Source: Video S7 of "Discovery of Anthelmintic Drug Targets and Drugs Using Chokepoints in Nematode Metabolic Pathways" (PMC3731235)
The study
The authors search nematode genomes for metabolic enzymes that alone make or use up a compound, pick existing drug-like compounds expected to hit them, and test these on the free-living worm C. elegans and on parasitic nematodes.

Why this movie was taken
It is one of a set showing worms with or without test compounds. Here larvae of Haemonchus contortus, a blood-feeding parasitic nematode, are exposed to compound 2, carbidopa, an inhibitor of L-DOPA decarboxylase. In the screen, 20 first-stage (L1) larvae were put in 50 µl of nematode medium with fecal slurry in a microtiter well, with compound in DMSO (0.078 to 20 µM); motility was scored once they had reached L3, and movement and shape were checked by eye at 72 h. The view is a single round field with no fluorescent marker. The dose, time after treatment, frame interval and scale of this movie are not stated; an untreated control is in a separate video.

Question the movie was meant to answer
How do the larvae move and look in the presence of this compound?

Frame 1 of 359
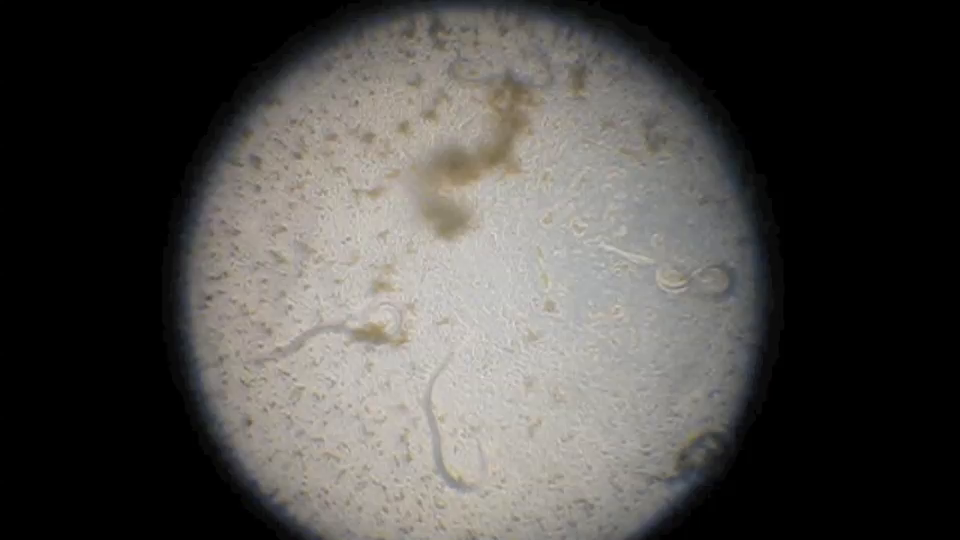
The system is a small population of Haemonchus contortus larvae living in fecal slurry, the habitat of their free-living stages. L1 and L2 larvae feed on bacteria; the L3, the infective stage, stops feeding and keeps the L2 cuticle as a sheath. Nematodes swim by contracting dorsal and ventral body-wall muscle alternately against a pressurised body cavity and elastic cuticle, so motor neurons, muscle and turgor must all work to make a travelling bend. Carbidopa targets the decarboxylase that turns L-DOPA into dopamine. In C. elegans the equivalent enzyme also helps make serotonin, and both amines modulate locomotion and feeding rather than drive the muscle directly, so the drug could alter the pattern of movement, or impair health and development, without simple paralysis.

At least two larvae hold long, smooth bodies with tapered ends: one is bent into a deep hook, and another extends from a brown clump of fecal matter with one end looped. A third probably curves beside the larger clump, and the paired coils near the field's edge may be a tightly coiled larva. The clear larvae look neither shrunken nor ruptured, suggesting that turgor is kept. A single frame cannot separate active bending from a fixed posture, and neither larval stage nor drug effect can be judged yet.

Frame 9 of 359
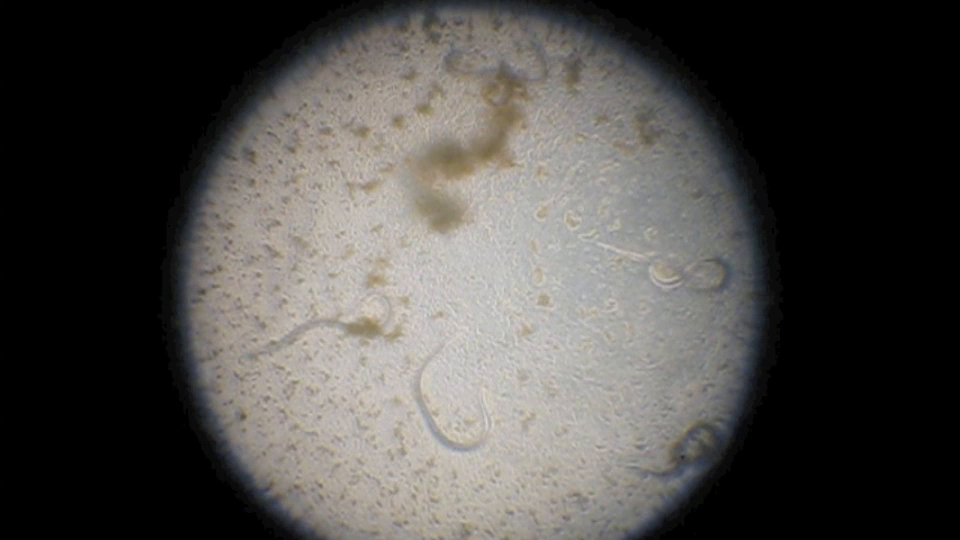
The freely lying larva is alive and actively bending, which settles the doubt left by the first frame. Its lower bend rises and spreads along the body over successive frames, turning the lopsided hook into a broad, rounded U. This goes well beyond the slight drift shared by the debris, so body-wall muscle is probably shortening along the inner side while the opposite side relaxes. Motor neurons, muscle and turgor therefore still work in this animal. The change is smooth rather than jerky, but without a frame interval its speed cannot be called slow or normal.

The larva caught in the fecal clump keeps nearly the same loop, moving only with the debris; it may be held, resting or weak. The paired coils also keep their shape, leaving their identity uncertain. A thin end beside the coil at the lower edge is clearer, probably because focus has shifted, and suggests another larva. One moving animal excludes complete paralysis, but not a subtler drug effect.

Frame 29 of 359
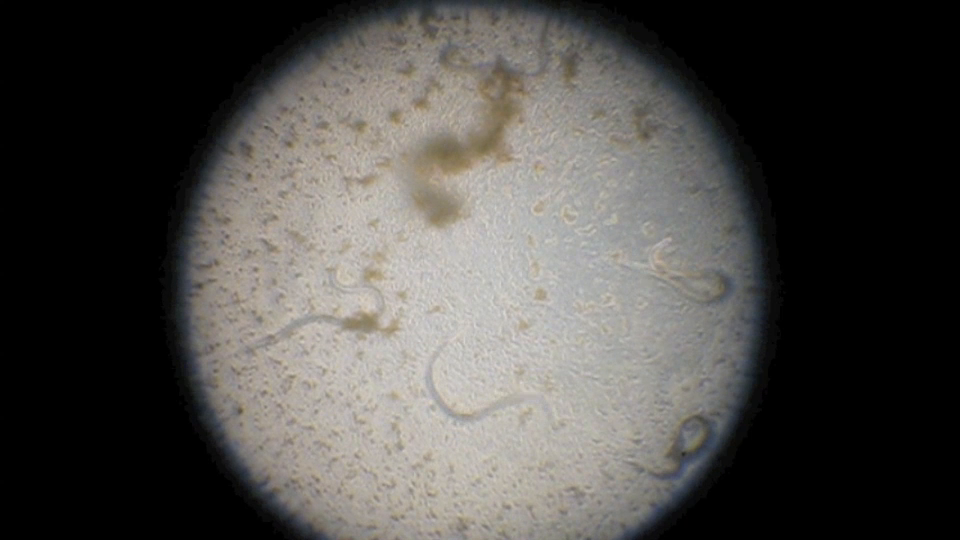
Bending now shows in several larvae, so muscle activity is not limited to one animal. The free larva swings one arm of its U outward, then curves its end the opposite way, giving an S. Opposite bends along one body suggest that dorsal and ventral muscle are contracting in different segments, as undulation requires.

The larva in the fecal clump is also active, so "resting or weak" no longer fits: its free end unfolds from the loop and hooks the other way, while the part on the far side of the clump hardly changes. The paired coils open into a long, folded body with a curled tip, confirming a larva, and the one beside the larger clump straightens an arm.

In the free and clump-held larvae, bending is strongest toward one end and gives little forward travel. Debris, local head-like searching or altered aminergic control could each explain this; without identified heads or a control here, a carbidopa effect remains unproven.

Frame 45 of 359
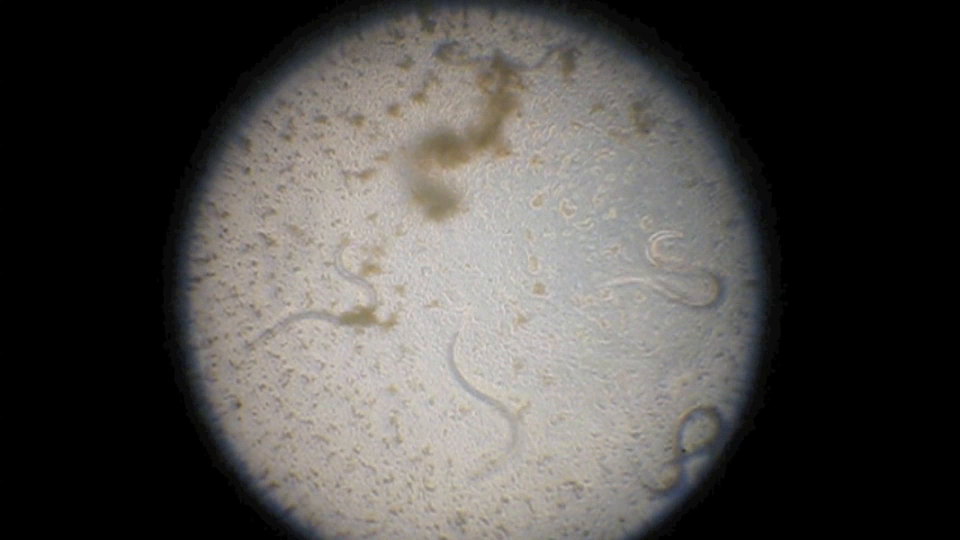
The free larva is now passing a bend along its body, the travelling wave that swimming depends on. The counter-bend that began near its lower end deepens and takes in more of the body, while the older bend flattens and moves toward the upper end. The S keeps the same sense, but its two bends change places in strength: the newer one now dominates. Muscle on opposite sides is therefore probably being activated in sequence, which weakens my earlier reading of bending confined mainly to one end. If this is forward swimming, in which nematode waves run head to tail, the lower end is the head, but the larva makes little net progress: its upper tip stays in place relative to debris.

All five larvae change shape. The clump-held one opens its free hook while its far part stays still, the folded one bends its thin end and widens its curled tip, and the one at the lower edge expands its coil and forms a second loop. The larva at the large clump folds its arm over late and quickly. Widespread paralysis is unlikely here. Strong coiling is not by itself a sign of carbidopa, because larvae in the untreated control video also bend into hooks and closed rings.

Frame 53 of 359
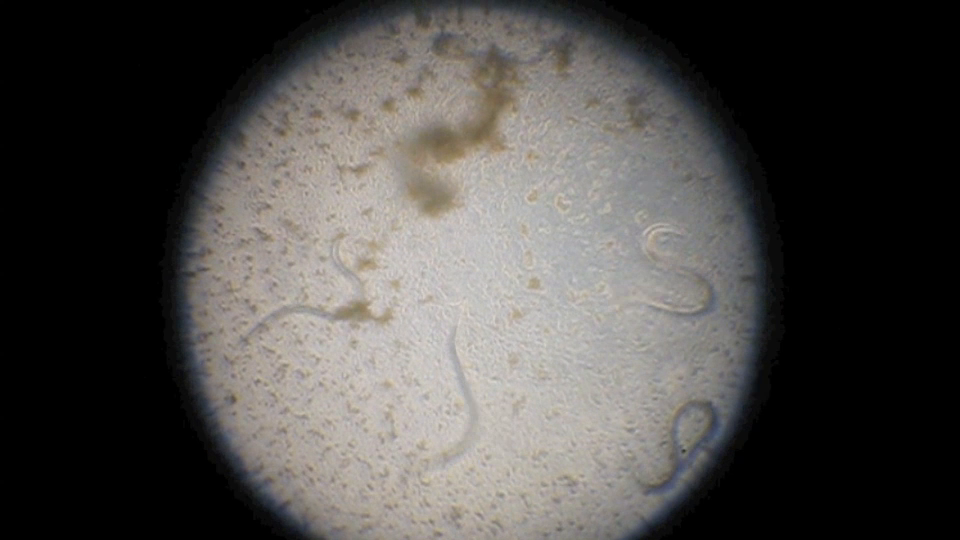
The free larva is finishing the wave it was passing. The older bend flattens almost completely at the upper end, leaving one shallow bend in the lower half, which swings steadily sideways by much more than the shared drift. Muscle at the upper end has probably relaxed on the side that was contracted. This supports a wave leaving by that end, though the remaining bend itself hardly advances along the body and no new counter-bend has clearly formed.

The coiled larvae also release their bends. The one at the lower edge opens its second loop early, keeping the first as a longer, narrower loop, and the folded one draws its pressed-together arms apart while its tip stays curled. Their coils are therefore at least partly reversible, which argues against lasting spastic contraction of the whole body. The clump-held larva only straightens slightly near the clump, probably because debris restrains it. Relaxation works as well as contraction, but a subtler carbidopa effect remains possible.

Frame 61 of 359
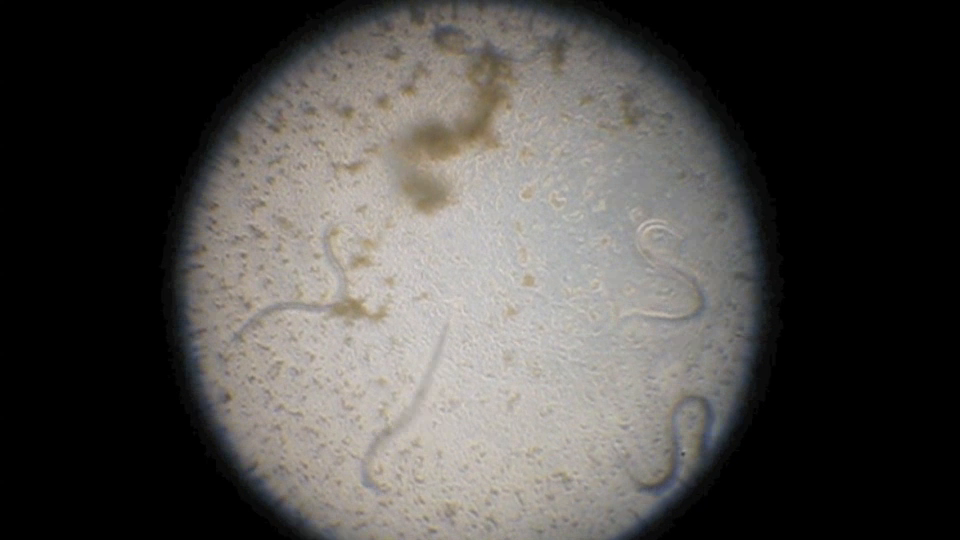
The free larva is starting the next half-cycle of its undulation: a counter-bend at its lower end turns the tip back the other way, while the older bend creeps up the body and flattens until the upper half is nearly straight. Since the tip was out of focus before, this counter-bend had probably already begun when I said none had clearly formed. Opposite bends have now arisen in turn from the same end, so the motor circuit is probably generating a repeating dorsal-ventral rhythm, with relaxation following contraction. This strengthens the case that the lower end is the head, though progress remains small.

The folded larva opens further into an S while its tip stays curled, and the one at the lower edge uncloses its loop, leaving two opposite bends. The clump-held larva gradually straightens its free arm, while the part beyond the debris barely moves. Alternating bends in several animals argue against locked muscle, but whether carbidopa alters their rate or depth needs the control.

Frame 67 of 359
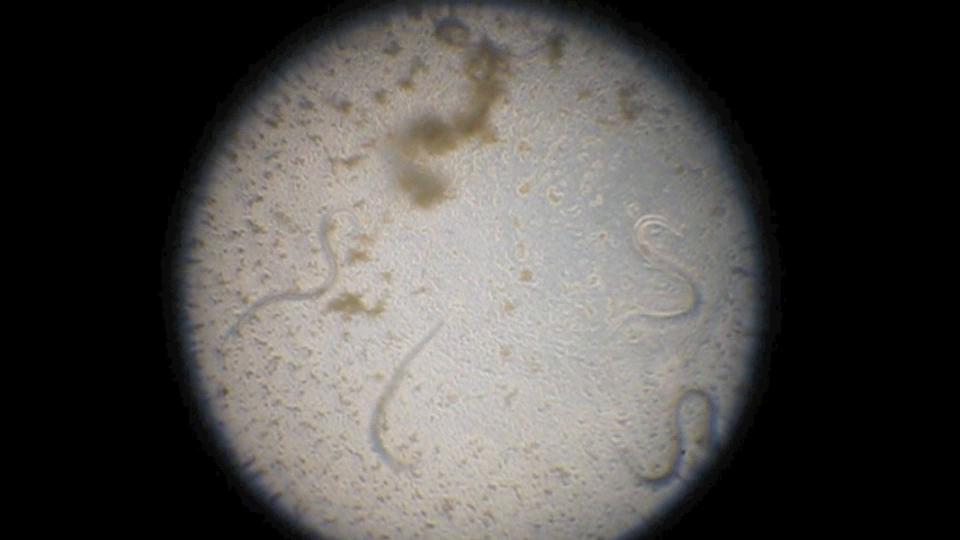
The free larva is carrying its new half-cycle forward: the counter-bend that began at the lower end spreads steadily up the body and broadens, replacing the older, opposite bend until most of the animal forms one shallow C. Muscle on the newly concave side is probably being recruited segment by segment while the other side relaxes, so the motor circuit is still coupling neighbouring segments. Net travel stays small.

The larva at the fecal clump comes away from it. Its middle slides sideways until a clear gap opens about halfway through the interval, while the debris only follows the shared drift, and its upper tip now hooks over. My "clump-held" reading was therefore too strong: the animal was lying over the debris or only lightly attached, and the stillness of its far part may have been a pause rather than restraint.

The folded and lower-edge larvae nearly hold their postures, so activity differs between animals at any moment. Pauses alone do not show a carbidopa effect.

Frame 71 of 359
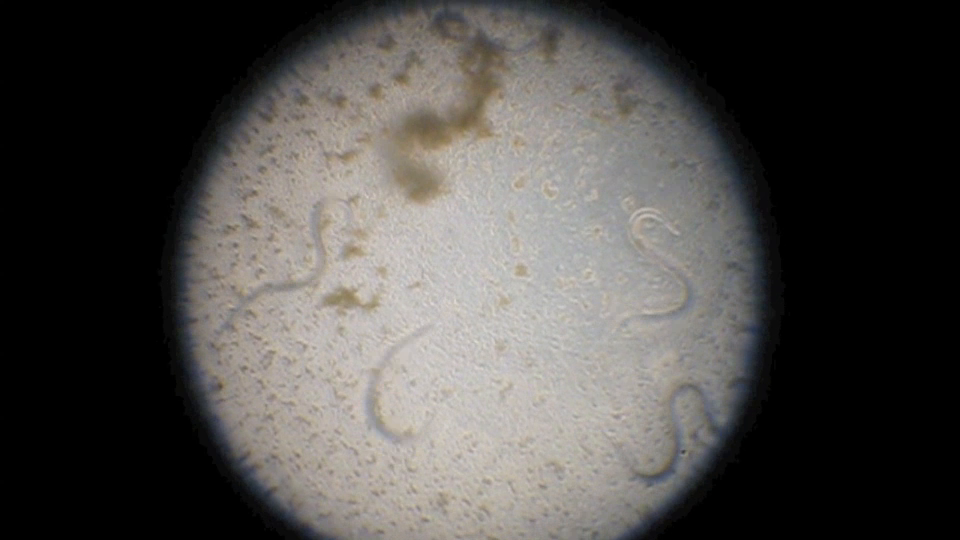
The free larva is deepening the half-cycle it began earlier, so muscle along the concave side is probably contracting further while the opposite side lengthens. Its shallow C closes steadily into a hook: the lower end swings inward and up, well beyond the shared drift, and the upper half curves the same way. The tip is faint, probably out of focus, but no counter-bend is evident yet. With curvature strongest near the lower end, the bend is mainly growing in depth, not advancing far along the body.

The larva at the lower edge resumes activity, its outer arm swinging out and opening the loop, so its last posture was a pause. The one that left the fecal clump keeps its hook but shifts slightly toward the hooked end relative to nearby debris, possibly a small slip along its own path. The folded larva barely changes. Activity thus starts and stops independently in each animal, which fits intermittent motor control; carbidopa's contribution remains unknown.

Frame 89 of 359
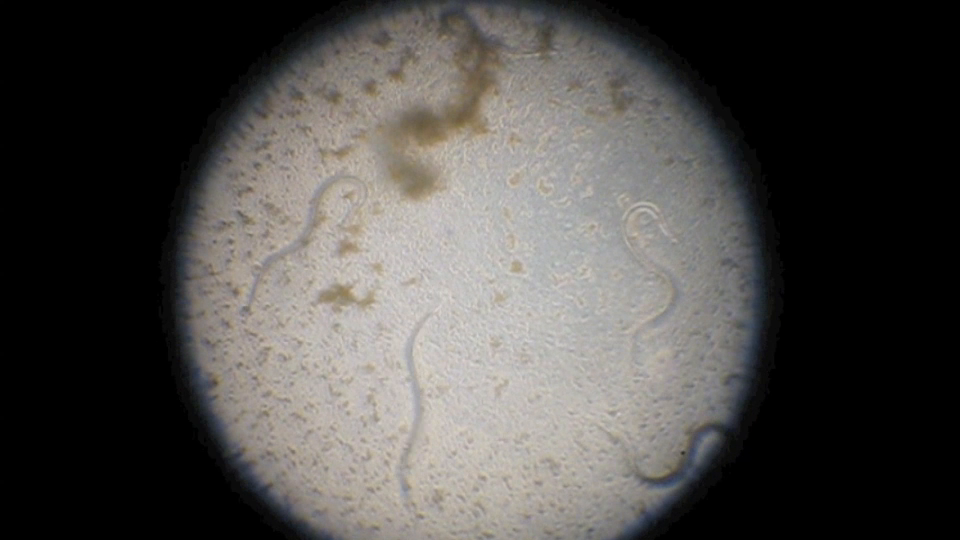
The free larva is releasing its hook and passing the next counter-bend up its body, so the bend that had mainly deepened is now travelling. Its lower arm first swings out and down, an opposite bend follows in that half, and finally the tip turns back again, leaving several shallow bends. Muscle on the two sides is therefore probably still activated in alternating sequence. The upper tip, now sharper, looks thin and pointed like a tail, which would fit the lower end being the head. Much of its displacement is unfolding, so forward travel remains uncertain.

The larva that left the fecal clump does make net progress: its whole body slides toward the hooked end relative to debris, and the trailing tip follows, strengthening the earlier hint of slip. The folded larva turns its thin end downward while keeping its opposite tip curled, and the lower-edge larva lowers its arch. Motor output can thus produce locomotion here, though carbidopa's influence on its rate or efficiency needs the control.

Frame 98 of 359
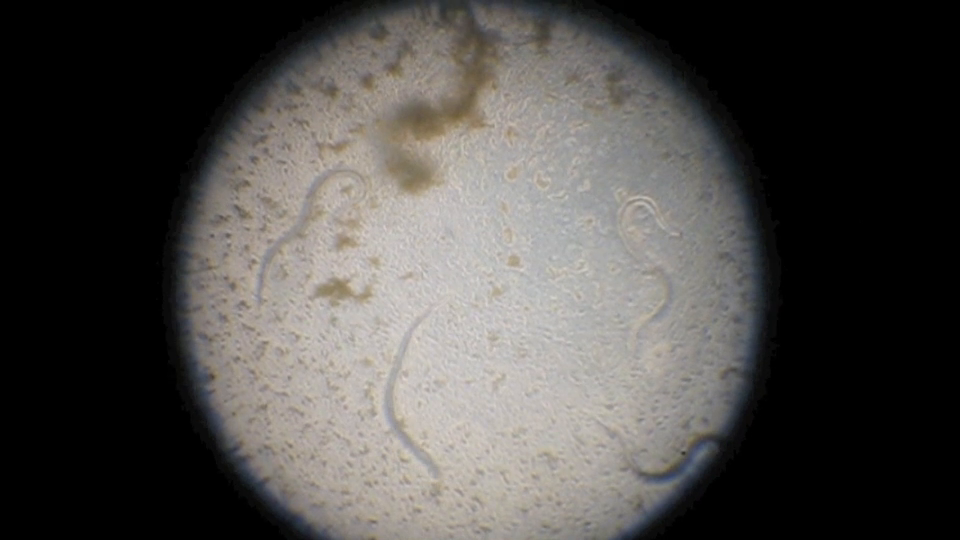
The free larva is sending another half-cycle of its undulation up the body. Its lower tip turns first and quickly. The bend behind it then climbs toward mid-body more gradually, erasing the opposite bend above and leaving one broad, shallow C. Muscle on the newly concave side is probably recruited segment by segment while the other side relaxes. Another bend starting at the lower end strengthens the case that this end is the head, although the thin upper tip stays almost in place relative to debris, so this wave again yields little travel. Thrust may be lost in the fluid, or the waves may be too shallow or irregular.

The larva that left the fecal clump swings its trailing tip sideways, past a particle, and curls its hooked end slightly tighter, but its middle mostly follows the shared drift, so its earlier advance has slowed. The lower-edge larva flattens its arch further, and the folded larva changes only modestly. Rhythm generation thus persists, but its link to locomotion is inconsistent, and carbidopa's part remains unproven.

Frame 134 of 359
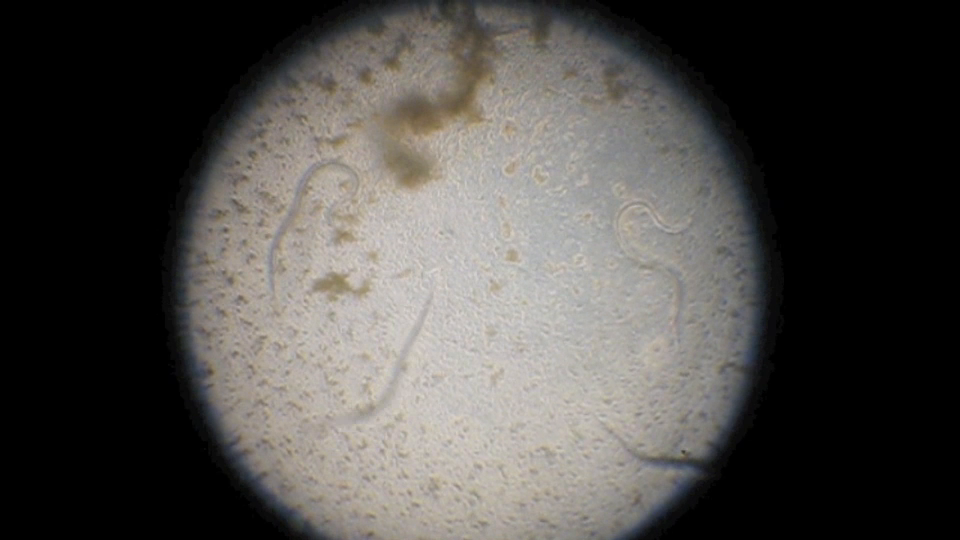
The free larva completes a full undulation and starts another, the clearest evidence yet of a repeating motor rhythm. Its lower end turns first, that half swings across into an S, and the opposite bend follows, restoring the broad C after about 24 frames. The same sequence then begins again, ending in a deeper sideways sweep. Alternating dorsal and ventral muscle activity is therefore probably being cycled, not triggered as isolated twitches. This weakens my suggestion that irregular waves explain the poor travel: the thin upper tip still barely leaves its place, so thrust may be lost in fluid or the tip may be lightly held.

The folded larva opens its tight hook, turns that tip outward and swings its opposite arm out, so its long-held curl is not a fixed contraction. The larva that left the clump gradually straightens its trailing half, and the lower-edge larva flattens. Timing and relaxation look competent, but without the control and real time, any carbidopa slowing cannot be judged.

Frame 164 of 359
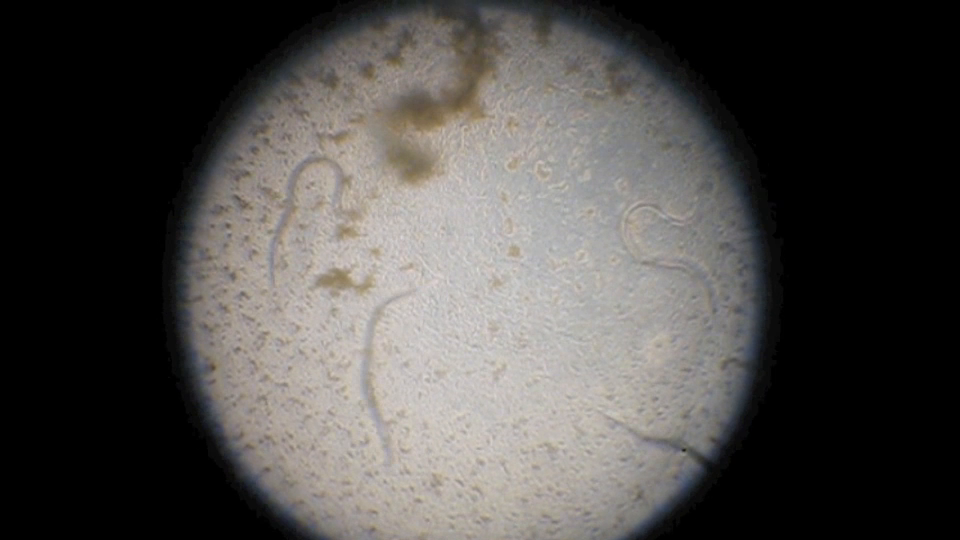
The free larva keeps its rhythm going through another complete undulation. Its lower end reverses first, the bend spreads up the body into a broad C, then that end swings back to form an S and turns again, with a similar posture returning after about 20 frames. That is close to the earlier 24, so the motor circuit is probably keeping a fairly steady tempo. The last bend travels almost to the thin upper end and bends the body sharply just before it. The wave therefore does not fade at mid-body, so poor wave propagation is a less likely cause of the poor travel. The tip itself stays near its place relative to debris, leaving light anchoring or lost thrust possible.

The larva that left the fecal clump narrows its arch, partly straightens its hooked end and gains an opposite bend just behind the arch, while the folded one gradually swings its thin end outward. The lower-edge larva changes little. Rhythmic strength clearly differs between animals, but whether carbidopa contributes cannot be told without the control.

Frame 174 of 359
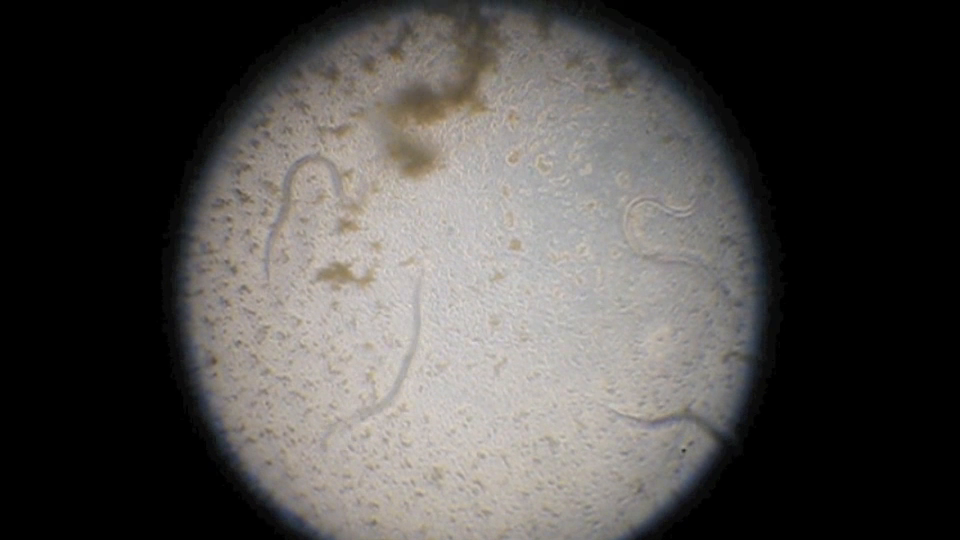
The free larva completes the opposite half of its undulation in about 10 frames, matching the 20 to 24 frames estimated for a whole cycle. Its lower end sweeps across first, mid-body follows to the other side, and the C reverses. The sharp bend before the thin upper tip then flattens, so muscle there has probably relaxed as the wave leaves. A slight counter-bend at the lower tip marks the next half-cycle. The upper tip stays beside the same particle, leaving anchoring or lost thrust open.

The larva that left the fecal clump turns its hooked tip outward, and the opposite bend behind its arch moves toward the trailing tip. This resembles a rearward wave in an animal that earlier advanced hooked end first. The lower-edge larva raises a new arch, ending its pause, and the folded one swings its thin end outward.

All four clearly visible larvae can still generate bends, so if carbidopa acts here, it has not abolished motor output; a control is needed to judge tempo.

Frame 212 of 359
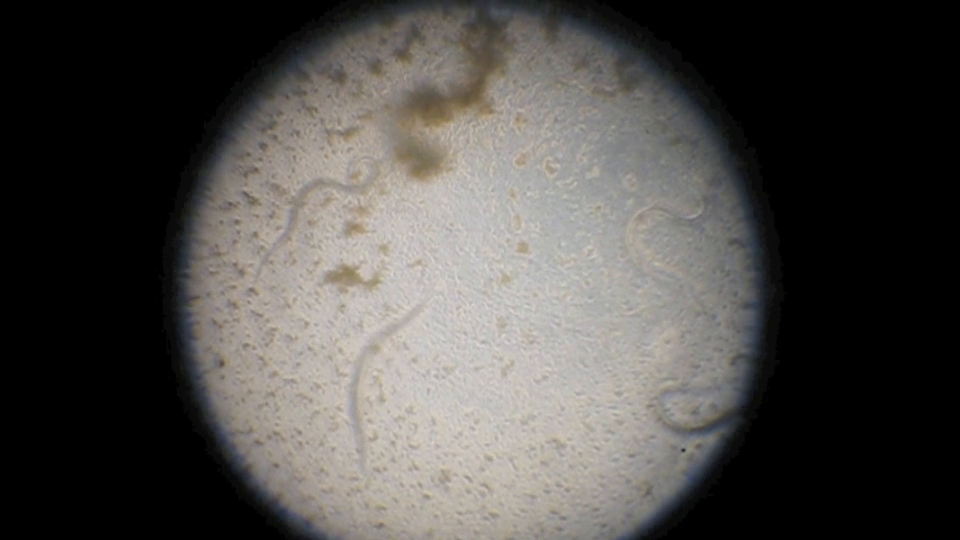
The free larva is still running its undulation, now faster. Its C reverses within about six frames, the lower half turns back while the older bend sharpens toward the thin upper end, and the whole sequence repeats. Two similar cycles fit into about 32 frames, roughly 16 each, whereas the cycles before them each took about 19 to 23, so the motor rhythm has quickened. The upper tip still stays near its particle, so a faster rhythm alone has not produced travel.

The lower-edge larva makes the strongest bend: its arch shifts toward the hidden end and flattens, then its thin end folds back quickly into a hairpin, probably by one-sided muscle contraction. This could be a turning movement, as in *C. elegans* omega turns, but its head is unidentified.

The larva that left the clump flattens its arch gradually while its hooked end curls into a loop. The folded larva changes little. Vigorous cycling and deep bending argue against general motor suppression, though not against altered aminergic patterning by carbidopa.

